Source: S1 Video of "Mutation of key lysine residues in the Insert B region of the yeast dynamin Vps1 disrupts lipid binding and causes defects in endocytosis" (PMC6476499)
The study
The authors ask what the Insert B region of Vps1 does in budding yeast. Insert B sits where classical dynamins have their lipid-binding PH domain. They change three neighbouring lysines in it (residues 591-593) to alanines, giving the KKK-AAA mutant, and test lipid binding, localization and membrane trafficking.

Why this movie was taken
To follow the protein over time in living cells. Vps1-GFP or Vps1(KKK-AAA)-GFP is expressed in cells lacking the VPS1 gene, so the tagged protein is the only Vps1 present. The grey-scale signal is GFP, showing where Vps1 is. Four panels side by side, labelled in the frames: the two on the left are wild-type Vps1-GFP, the two on the right are Vps1(KKK-AAA)-GFP. Fluorescence microscopy, 0.5 s exposure, one frame per second, printed clock 0 to 90 s, assembled for playback at 5 frames per second. Scale bar 2 µm.

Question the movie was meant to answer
Where is the GFP signal in cells with each version of Vps1, how does it behave over time, and does it differ between the two versions?

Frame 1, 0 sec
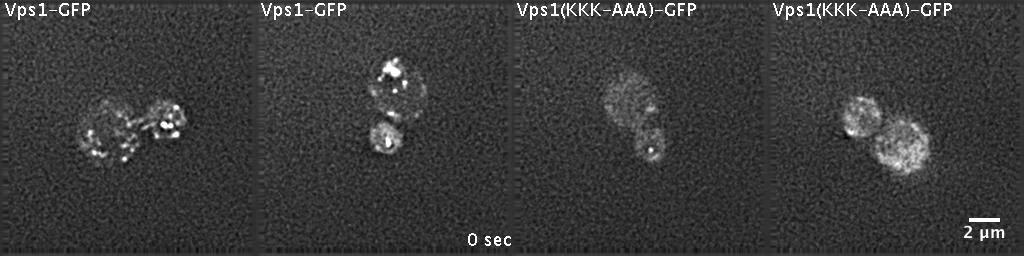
Vps1 is a dynamin-like GTPase that, from other work, assembles into oligomers on membranes and uses GTP hydrolysis to constrict or cut them [PMC13534707], serving endosomal sorting, endocytosis, vacuole fusion and peroxisome fission [PMC10112978]. It has no PH domain; Insert B sits in its place, and its three lysines could hold the protein on negatively charged lipids. Replacing them with alanine removes that charge, so the movie tests whether Vps1 still gathers on membranes. Because the tagged copy is the only Vps1, the GFP signal reports the whole pool.

All four examples are budded cells, a mother with its daughter. Wild-type Vps1 is already concentrated at discrete sites: many small puncta in the first mother and bud, and in the second pair a large cluster at the mother's pole away from the bud, separate spots, and an elongated structure in the bud over a fainter cytosolic pool. Many are probably endosomes, since in other work Vps1-GFP overlaps an endosome marker but not the late-Golgi protein Sec7 [PMC8504969]; no organelle marker confirms this here. Mutant Vps1 is mostly spread through the cytoplasm, with one clear punctum in the third pair's bud, weaker spots near its neck, and only mottled signal in the fourth pair. Assembly therefore looks reduced but not abolished; one time point cannot show how long these structures last.

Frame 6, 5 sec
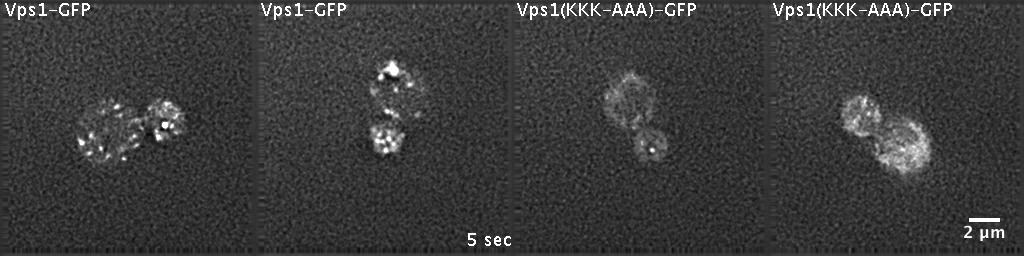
Wild-type Vps1 stays assembled while its structures move within seconds. In the first bud, crowded puncta separate into about five bright spots within 1-2 s, then most dim or shift until one dominates beside a lower patch. The mother's puncta also rearrange, and the signal near the neck weakens. In the second pair, the cluster at the mother's far pole holds its place, while the bud's elongated structure gives way to several spots. It may have been neighbouring puncta, or one smeared by movement during the exposure, rather than a tubule.

These are probably mobile endosomal or Golgi membranes carrying Vps1. A vanishing spot could mean Vps1 release or departure from focus, so neither disassembly nor fission is established.

The mutant's single bud punctum in the third pair also persists, so without the lysines Vps1 can still form a structure lasting at least 5 s. The weak spots near that neck fade, and most mutant protein stays diffuse, with only faint, changing specks in the fourth pair.

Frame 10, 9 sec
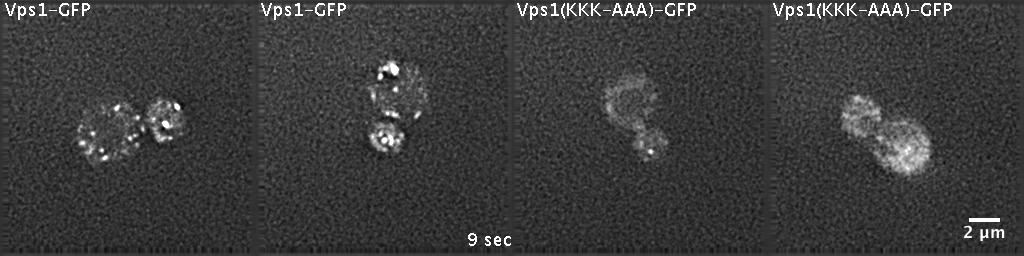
Wild-type Vps1 keeps two kinds of assembly: long-lived ones that stay put and others that rearrange each second. In the second pair, the far-pole cluster and a separate punctum inside the mother persist throughout. The cluster changes outline, though, and looks lobed by 9 s, as expected if it is several neighbouring membranes rather than one body. Near this mother's neck, separate spots at 5 s merge into a short bar at 7-8 s and are separate again by 9 s. Going from spots to bar and back within 4 s fits closely spaced, shifting puncta better than one tubule being cut. The first bud keeps its central spot, while a second bright one is seen at its edge at 8-9 s.

The mutant's bud punctum in the third pair has now lasted 9 s, so the lysines are not strictly needed for a stable assembly. The mother's diffuse signal surrounds a darker centre, probably a vacuole excluding cytosolic Vps1. In the fourth pair, bright specks rarely hold their position between frames, consistent with brief, weak binding or noise over a cytosolic pool.

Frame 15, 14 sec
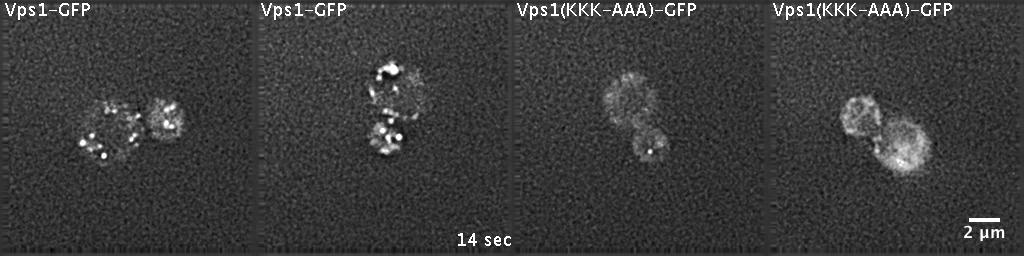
Wild-type Vps1 keeps its bright assemblies while their arrangement changes, most quickly in the first bud. Its single edge spot is joined by a second at 12 s, and three lie in a row at 13 s. By 14 s, two close spots remain deeper in the bud, while the central spot has become a pair. Vps1-coated membranes may be dividing or new ones arriving, but motion through focus could give the same sequence. In the same mother, groups opposite the bud and beside the neck persist, so not all of its puncta are short-lived. The second pair's far-pole cluster also stays, its inner punctum dims at 11-12 s and recovers by 13 s, and a new punctum appears in the neck at 13 s, between the mother's neck-side puncta and the bud.

The mutant's lone bud punctum in the third pair has lasted 14 s. That mother's dark centre persists, its signal about half that of the surrounding cytoplasm, as expected of a vacuole. In the fourth pair, the bud looks rim-like at 14 s because cytosol surrounds a dark organelle near the neck, not because Vps1 coats its membrane, and a few specks appear near the neck.

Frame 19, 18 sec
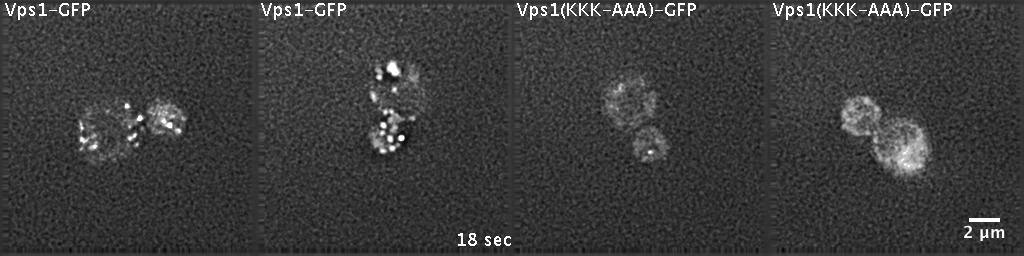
Wild-type Vps1 keeps some assemblies anchored while neighbouring ones move or vanish within a second or two. In the first mother, signal beside the neck forms a short bar at 16 s, then two spots about 0.8 µm apart at 17 s and 1.1 µm apart at 18 s, one staying at the neck and the other moving away along the cell edge. That stepwise separation suggests two carriers parting, or one membrane dividing; Vps1-driven fission is possible but unproven. A nearby pair barely moves, and the edge spot opposite the bud holds its place amid a brief streak at 18 s, whereas an isolated punctum on the mother's flank is lost after 15 s. In the second pair, the far-pole cluster persists while more puncta gather around the neck. A punctum held in the neck through 17 s is replaced at 18 s by one on the bud's rim; it may have crossed, but 1 s sampling cannot link the two.

The mutant's lone bud punctum has now lasted 18 s. The third mother's dark centre and the dark area in the fourth pair's bud both persist, so organelles exclude the mutant from fixed regions while most of it stays cytosolic.

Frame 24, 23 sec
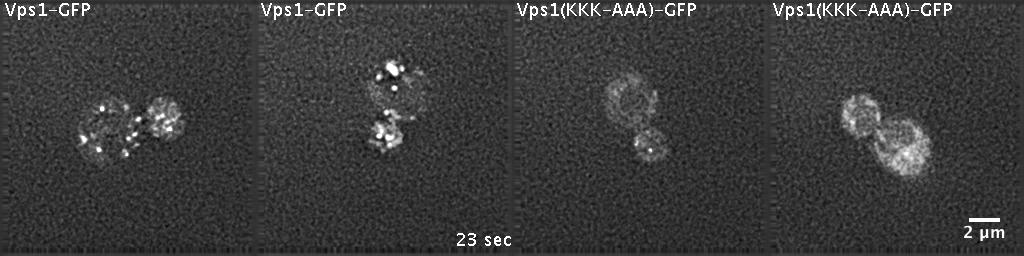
Wild-type Vps1 keeps its long-lived assemblies while smaller ones gather beside them or leave. In the second pair, the far-pole cluster and the mother's inner punctum hold their places. A small spot is seen beside the cluster at 21 s and lies almost against it at 22-23 s, so a Vps1-carrying membrane may be docking there; budding from the cluster is less likely given that order, but entry into focus could look similar. Puncta form a chain through the neck at 19-20 s, then mainly those on the mother's side remain. Passage between the cells is possible but not shown. The bud loses its bright edge spot after 19 s and ends with fewer distinct spots over a mottled background, through movement, release or defocus.

The mutant's bud punctum in the third pair stays nearly constant in brightness through 22 s and dips only slightly at 23 s, as expected of one compact, slowly exchanging body. In the fourth mother, mutant Vps1 surrounds darker lobes on the side facing the neck, probably vacuole, with its cytosol gathered in the opposite half.

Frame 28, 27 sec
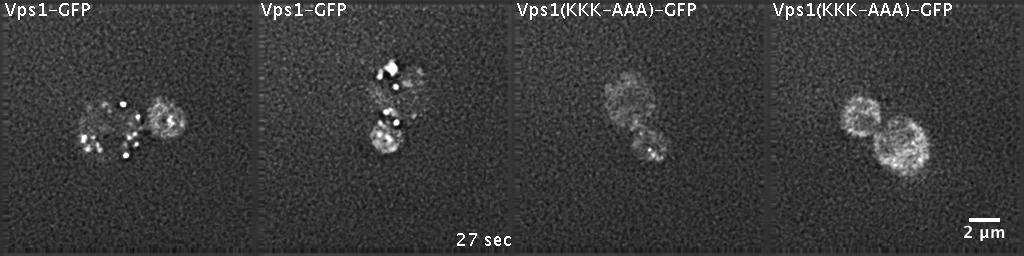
Wild-type Vps1 again shows stable assemblies with mobile neighbours. In the second pair, the small spot beside the far-pole cluster touches it at 25 s and is no longer separate at 26-27 s. This strengthens the docking reading, although fusion, release of Vps1 or defocus could each end it that way. The cluster meanwhile pushes out a lobe on its opposite side, so it is itself being remodelled. The inner punctum stays put. In the bud, spots seem to link up at 24 s, form a bar about 1 µm long at 25 s, and become separate, dimmer spots by 27 s. Vps1 may briefly coat a tubule that then breaks up, but aligned or moving puncta remain as likely. A bright spot also appears at the bud side of the neck at 26 s and stays. The first mother keeps its neck-side puncta.

The mutant's bud punctum has lasted 27 s and now has a second spot beside it, while a spot at that mother's edge is clear only at 25 s. In the fourth mother, mutant Vps1 still leaves the neck-facing lobes dark, and no lasting spot forms.

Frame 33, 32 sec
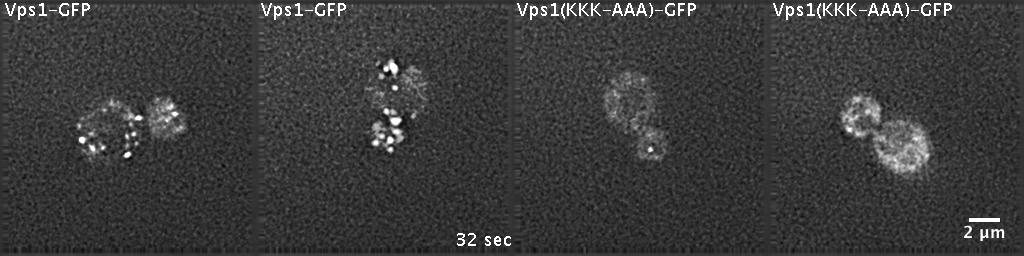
Wild-type Vps1 is gathering at the neck of the second pair while the far-pole cluster comes apart. At the neck, separate puncta form a chain at 28 s, and by 30-32 s the spot nearest the bud has become a broad, bright body, with smaller ones on the mother's side; clustering membranes, or more Vps1 on one membrane, would look similar. The cluster becomes a hook with two ends at 29-30 s, and a separate spot lies beside its core by 32 s. Its bright core shrinks from about 0.3 to 0.2 µm² in this interval while the inner punctum keeps its brightness, so bleaching is not the cause. Membranes leaving a crowded site, or a tubule breaking up, would give this; the spot that docked earlier does not reappear on its own side. In the bud, mottled signal resolves into many discrete, shifting puncta by 29-30 s, through recruitment or refocusing.

The first mother loses a punctum on one flank after 29 s while its neck-side groups persist, and a short bar reaches through its neck at 29 s.

In the third pair, the mutant's second bud spot disappears, leaving one punctum at 32 s. The fourth bud shows a bright edge patch only at 30 s.

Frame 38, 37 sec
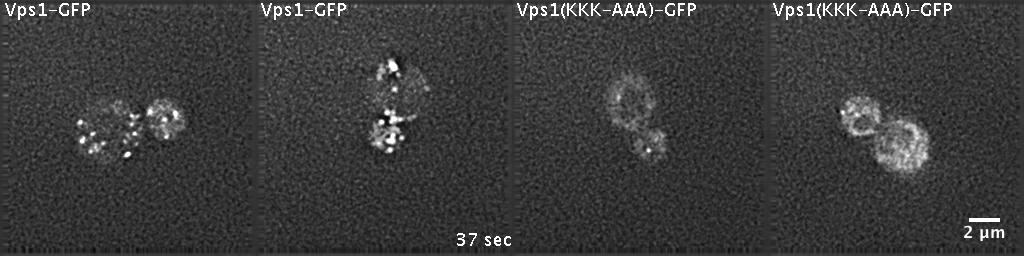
Mutant Vps1 can also concentrate briefly, but its spots do not last as wild-type assemblies do. In the fourth pair, a spot at the bud edge is visible at 32 s, brightest at 34 s and gone by 35 s; another is seen elsewhere on the edge at 37 s. Weak binding at the cortex, perhaps at endocytic sites, could do this, as could a small membrane passing through focus. The dark areas in that bud and in the third mother remain, as expected of organelles excluding cytosolic Vps1. The third bud's punctum persists to 37 s with unchanged brightness.

Wild-type Vps1 keeps the second pair's inner punctum, and the far-pole cluster continues to break down: small spots lie on two sides of a compact core at 33-36 s and blur into a patch at 37 s. The broad neck body becomes a hook reaching into the bud at 33 s, a bar along the mother-bud axis at 35 s and two puncta at 36 s, one in the neck and one in the bud. A tubule stretched through the neck and cut would give this order, but so would two crowded puncta moving apart. The first mother's neck-side groups persist, while several spots sharpen in its bud.

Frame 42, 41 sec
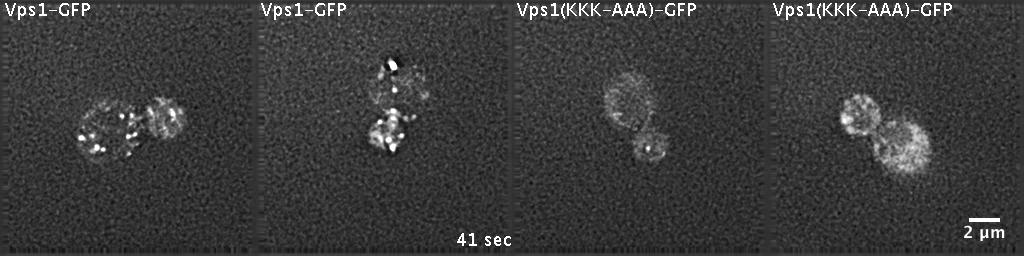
Wild-type Vps1 holds its anchored assemblies while smaller ones regroup each second. In the second pair, the far-pole assembly and inner punctum persist, but the small spot on the assembly's inner side is no longer separate by 39 s, and a looser patch beside it resolves into spots, then fades: contact, dispersal or defocus. By 41 s the assembly is a single compact oval.

An arm of signal running from this neck along the mother's edge alternates between a line (37, 39 s) and separate spots (38, 41 s). Repeated switching fits a few closely spaced, moving puncta better than a tubule being cut once. At the neck, puncta stack into a column reaching the bud by 41 s, but no spot can be followed across. The bud's large bright body breaks into spots, with one staying central from 39 s.

The first mother keeps its neck-side groups, while its lower edge punctum fades after 38 s.

The mutant's bud punctum in the third pair has lasted 41 s at steady brightness. In the fourth pair, mutant Vps1 stays diffuse, with brighter patches at the bud edge at 38, 40 and 41 s.

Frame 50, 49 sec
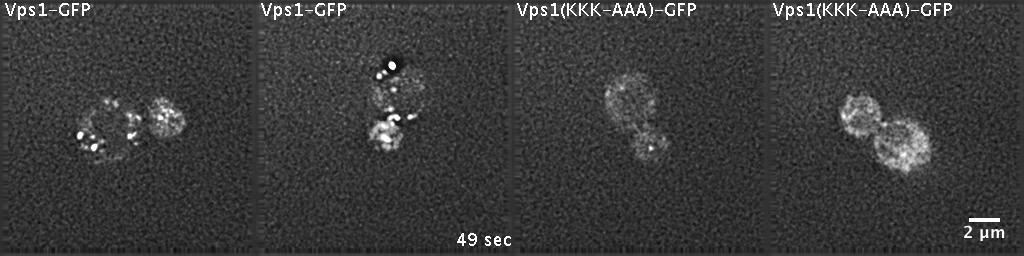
Wild-type Vps1 shows its clearest separation so far in the second pair. Beside the far-pole assembly, a loose patch becomes a spot with a thin extension about 1 µm long at 44 s, a two-lobed bar at 45 s and two touching spots at 46 s, which are joined again at 47 s and distinct at 48-49 s. A Vps1-coated tubule dividing would give the first steps, but the renewed contact means two neighbouring puncta, or incomplete division, fit as well. The neck's side arm behaves the same way: continuous at 44-45 s, with a separate outer spot at 46 s, a line again at 47 s and separate at 48-49 s, so no cut is shown. The column at the neck also loosens into smaller spots, while bud puncta converge into a central elongated body by 49 s. The inner punctum and the first mother's neck-side groups persist.

The mutant's bud punctum in the third pair has lasted 49 s. In the fourth mother, mutant Vps1 stays diffuse around its dark lobes, with flecks at their far side at 44 and 47 s and in the far half at 48 s, none held as an assembly.

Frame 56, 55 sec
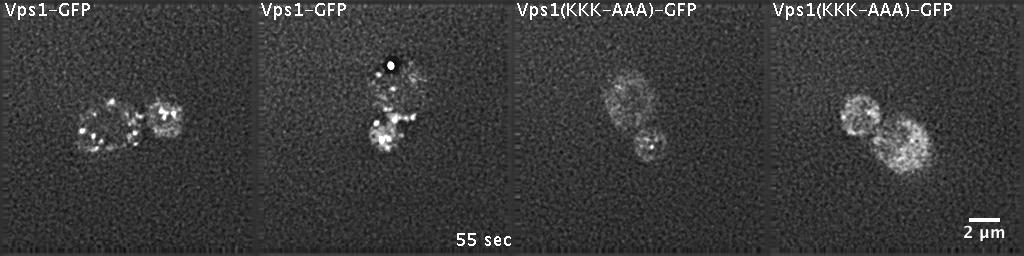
Wild-type Vps1 keeps regrouping around stable anchors. In the second pair, the far-pole assembly and inner punctum persist, but of the two spots that separated beside the assembly, only the outer one is clear by 55 s. Whether the other rejoined the assembly, released Vps1 or left focus is unresolved. The neck's side arm, with a separate outer spot at 49 s, is again nearly continuous at 55 s, so its gap was probably reversible spacing between puncta, not a lasting cut. A bright punctum takes up a fixed place at the bud's edge beside the neck from 51 s, while that bud's other spots gather into fewer, larger bodies. In the first pair, a short bar appears at the neck at 51 s and is gone afterward, while bud puncta draw into a linked, bright group by 55 s, probably clustering membranes.

The mutant's bud punctum in the third pair has lasted 55 s. In the fourth mother, a brighter patch flanks the dark area at 50 s and again at 54 s. Mutant Vps1 may bind that organelle weakly, but crowded cytosol beside it could look the same.

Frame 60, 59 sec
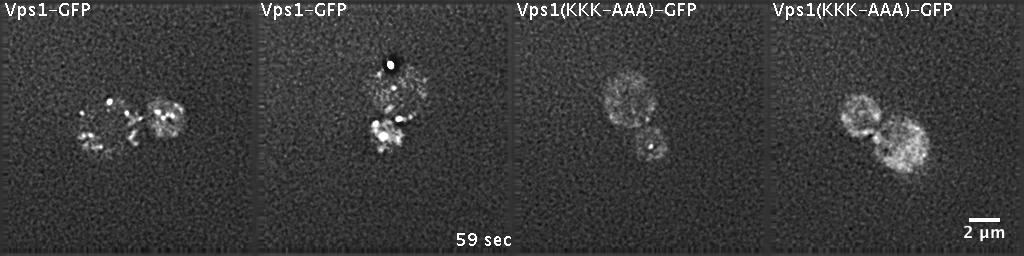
Wild-type Vps1 keeps rearranging around fixed assemblies. In the second pair's bud, two touching central spots at 55 s become a bar at 57-58 s and one rounder body at 59 s, while the edge punctum beside the neck stays. Membranes carrying Vps1 may be clustering or fusing, or the pair may have rotated until one spot hides the other. The neck's side arm again switches between spots and a line. Its bright end shifts toward the neck by 58 s, probably through puncta moving along it. The far-pole assembly stays a compact oval, so a long-lived aggregate is also possible; its dark ring comes from image processing, not Vps1 exclusion. In the first bud, the linked group opens into separate spots at 56-57 s, supporting reversible clustering.

The mutant's bud punctum in the third pair has lasted 59 s. In the fourth pair, mutant Vps1 forms a neck spot at 56 s, brightens across the neck and nearby bud at 57 s, fades at 58 s, and shows a spot at the same place on the mother's side at 59 s. This suggests a preferred binding site near the neck, or small bodies passing through focus, within a mostly diffuse pool.

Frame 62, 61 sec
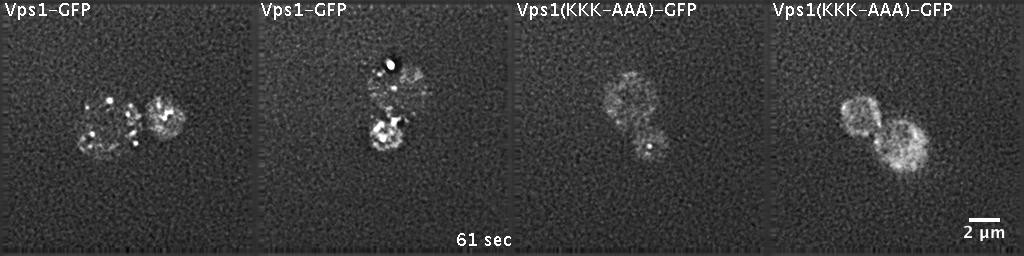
Wild-type Vps1 is regrouping fastest in the second pair's bud and neck. The round body in the bud stretches into a bar at 60 s, then breaks into a smaller central body with a neighbouring spot at 61 s, while signal around the bud's edge forms a patchy ring. The reopening argues against lasting fusion at 59 s and favours crowded membranes passing or touching; the ring probably reflects membranes around an organelle. At the neck, the side arm's bright end holds at 60 s, then lies slightly nearer the bud and looks angular as its outer spot fades. This continues the earlier shift, but entry into the bud is not shown. The far-pole assembly and inner punctum persist, although a patch briefly adjoins the punctum at 60 s. The first bud's spots also draw together.

The mutant's bud punctum in the third pair has lasted 61 s. In the fourth pair, the neck spot is as bright at 60 s as before and still close by, though fainter, at 61 s. Mutant Vps1 therefore held one small site for about 3 s, longer than its usual specks, while most stayed diffuse.

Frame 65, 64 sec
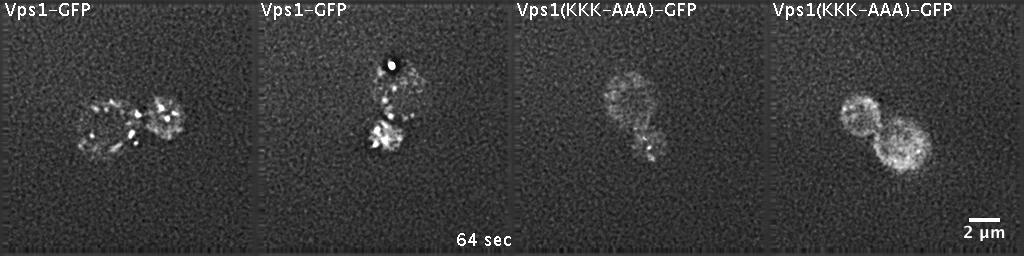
Wild-type Vps1 disperses from the second pair's neck while neighbouring puncta line up inside the mother. The angular body at the end of the side arm shrinks to a compact spot at 62 s, and the rest of the arm is left as faint separate spots. From 63 s a chain runs from that spot into the mother along the margin of a dark, puncta-free area, probably the vacuole, with a bright punctum at its inner end by 64 s. The neck body was probably several crowded membranes that spread apart, though Vps1 release or fission could also shrink it. A spot appears just inside the bud at 62-63 s, but passage through the neck is not shown. The bud's patchy ring breaks into discrete spots, then partly links again. The far-pole assembly and inner punctum persist. The first bud's linked group reopens at 62 s, again as reversible clustering.

The mutant's bud punctum in the third pair has lasted 64 s, with a second spot at that bud's edge at 62 and 64 s. The fourth pair's neck spot is gone by 62 s and mutant Vps1 stays diffuse, so that site was not permanent.

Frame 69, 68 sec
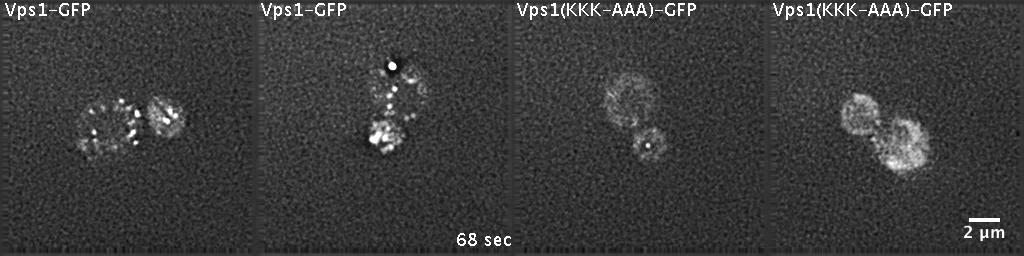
Wild-type Vps1 holds a more ordered arrangement inside the second mother. The chain between the neck and the inner punctum lasts through 68 s; the inner punctum is still while the chain's innermost member closes on it from about 1.0 to 0.5 µm. The chain follows the margin of the dark, vacuole-like area, where prevacuolar endosomes are known to sit [PMC7338053], so these may be endosomes; neither is labelled. In that bud, two distinct edge spots at 65 s are drawn into a crowded cluster by 67-68 s, probably regrouping.

The first mother's puncta also encircle a dark interior. A thin line about 2 µm long joins one of its neck-side spots at 65 s, is beaded at 66 s and has gone by 67 s, leaving the spot. A Vps1-coated tubule that breaks would do this, as would aligned puncta or movement during the exposure. Its bud's spots align into short bars at 68 s.

The mutant's bud punctum in the third pair has lasted 68 s. In the fourth pair, a strip along the mother's edge by the neck at 65-66 s thins and breaks up. A dark area beside it and a brighter far side suggest cytosol squeezed around an organelle, so the strip need not mean cortical binding.

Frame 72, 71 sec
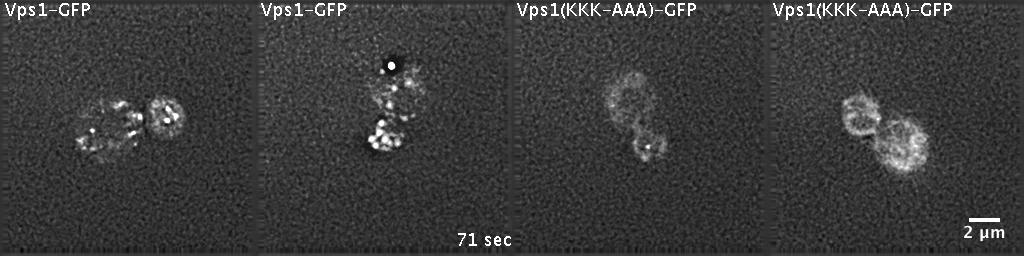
Wild-type Vps1 loosens its crowded cluster in the second bud while part of the neighbouring mother's chain draws together. The bud's edge mass becomes a bar beside a separate spot at 70 s, then several discrete puncta at 71 s, so the crowding at 67-68 s was again reversible. One bright spot appears on the bud's neck side at 70 s and stays; it may have moved from the cluster or come into focus. In the mother, two chain puncta touch at 69 s, form one elongated body at 70 s and one rounder spot at 71 s, while the inner punctum stays. Membrane contact or fusion would give this order, but so would one punctum hiding another or leaving focus. A bright spot beyond the inner punctum at 69-70 s continues the row around the dark, vacuole-like area. The far-pole assembly persists with a small spot beside it.

The mutant's bud punctum in the third pair has lasted 71 s without dimming. In the fourth pair, the mutant stays diffuse; its mother still has a dark neck-facing half and a brighter far half, consistent with organelles displacing cytosol rather than membrane binding.

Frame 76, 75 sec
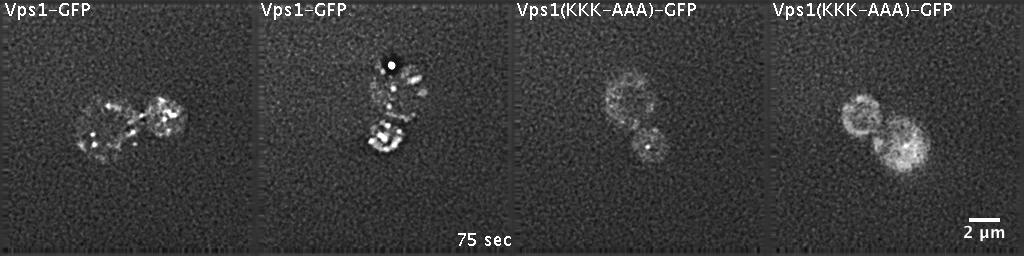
Wild-type Vps1 in the second bud switches between a linked edge arrangement and separate puncta. Signal curves around a bright central spot at 73 s, splits into distinct puncta at 74 s and partly links along the edge again at 75 s. This repeats the earlier patchy ring, so Vps1-bearing membranes probably crowd at the bud's periphery, perhaps around an organelle, rather than forming a continuous coat. In that mother, an elongated body on the side away from the chain is clear at 72-73 s, fades at 74 s, and two short bodies lie there at 75 s. Fission could give this, but the dim gap makes refocusing or new arrivals equally plausible. The inner punctum and far-pole assembly persist. In the first pair, a punctum sits at the neck, without visible passage into the bud.

The mutant's bud punctum in the third pair has lasted 75 s. In the fourth mother, mutant Vps1 shows a patch beside the neck and a brighter interior spot at 75 s, but neither is yet a lasting assembly and most protein stays diffuse.

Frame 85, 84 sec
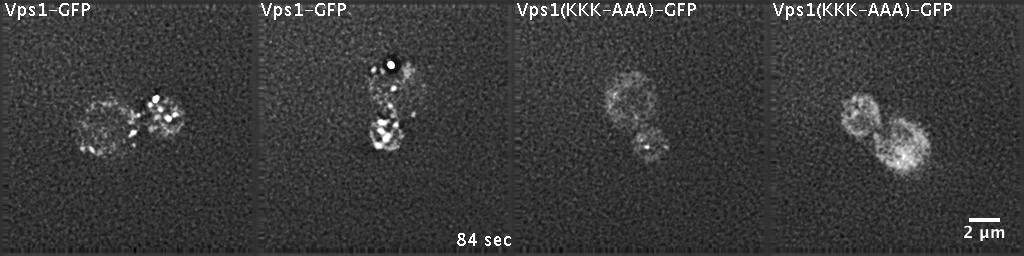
Wild-type Vps1 bridges both necks while anchors hold. In the first pair, the neck punctum stretches at 75 s and becomes a bar spanning the neck at 76 s as a bright spot appears at the bud's edge; the bar has broken up by 77 s and the edge spot stays. At 83 s that spot is a bar about 1 µm long, and at 84 s two spots, the larger farther along the edge. In the second pair, a body in the neck brightens at 82-83 s; at 84 s it is gone and a bright spot lies about 0.4 µm farther in, at the bud's edge. These are the best candidates for carriers entering the bud, and the first bud's bar for fission; in other work Vps1-GFP on endosomes elongates and then divides [PMC8504969]. One-second sampling cannot exclude separate puncta.

In the second mother, the far-pole assembly, inner punctum and chain punctum persist, two small spots stay beside the assembly from 77 s, and the side arm breaks up. The short bodies alternate between haze and a sharp spot (81-83 s), favouring refocusing. The first mother's neck-side puncta stay.

The mutant's bud punctum in the third pair has lasted 84 s, briefly dimmer at 82 s. In the fourth mother, a sharp spot at 79 s is gone a second later, and the 75 s patch and spot do not last.

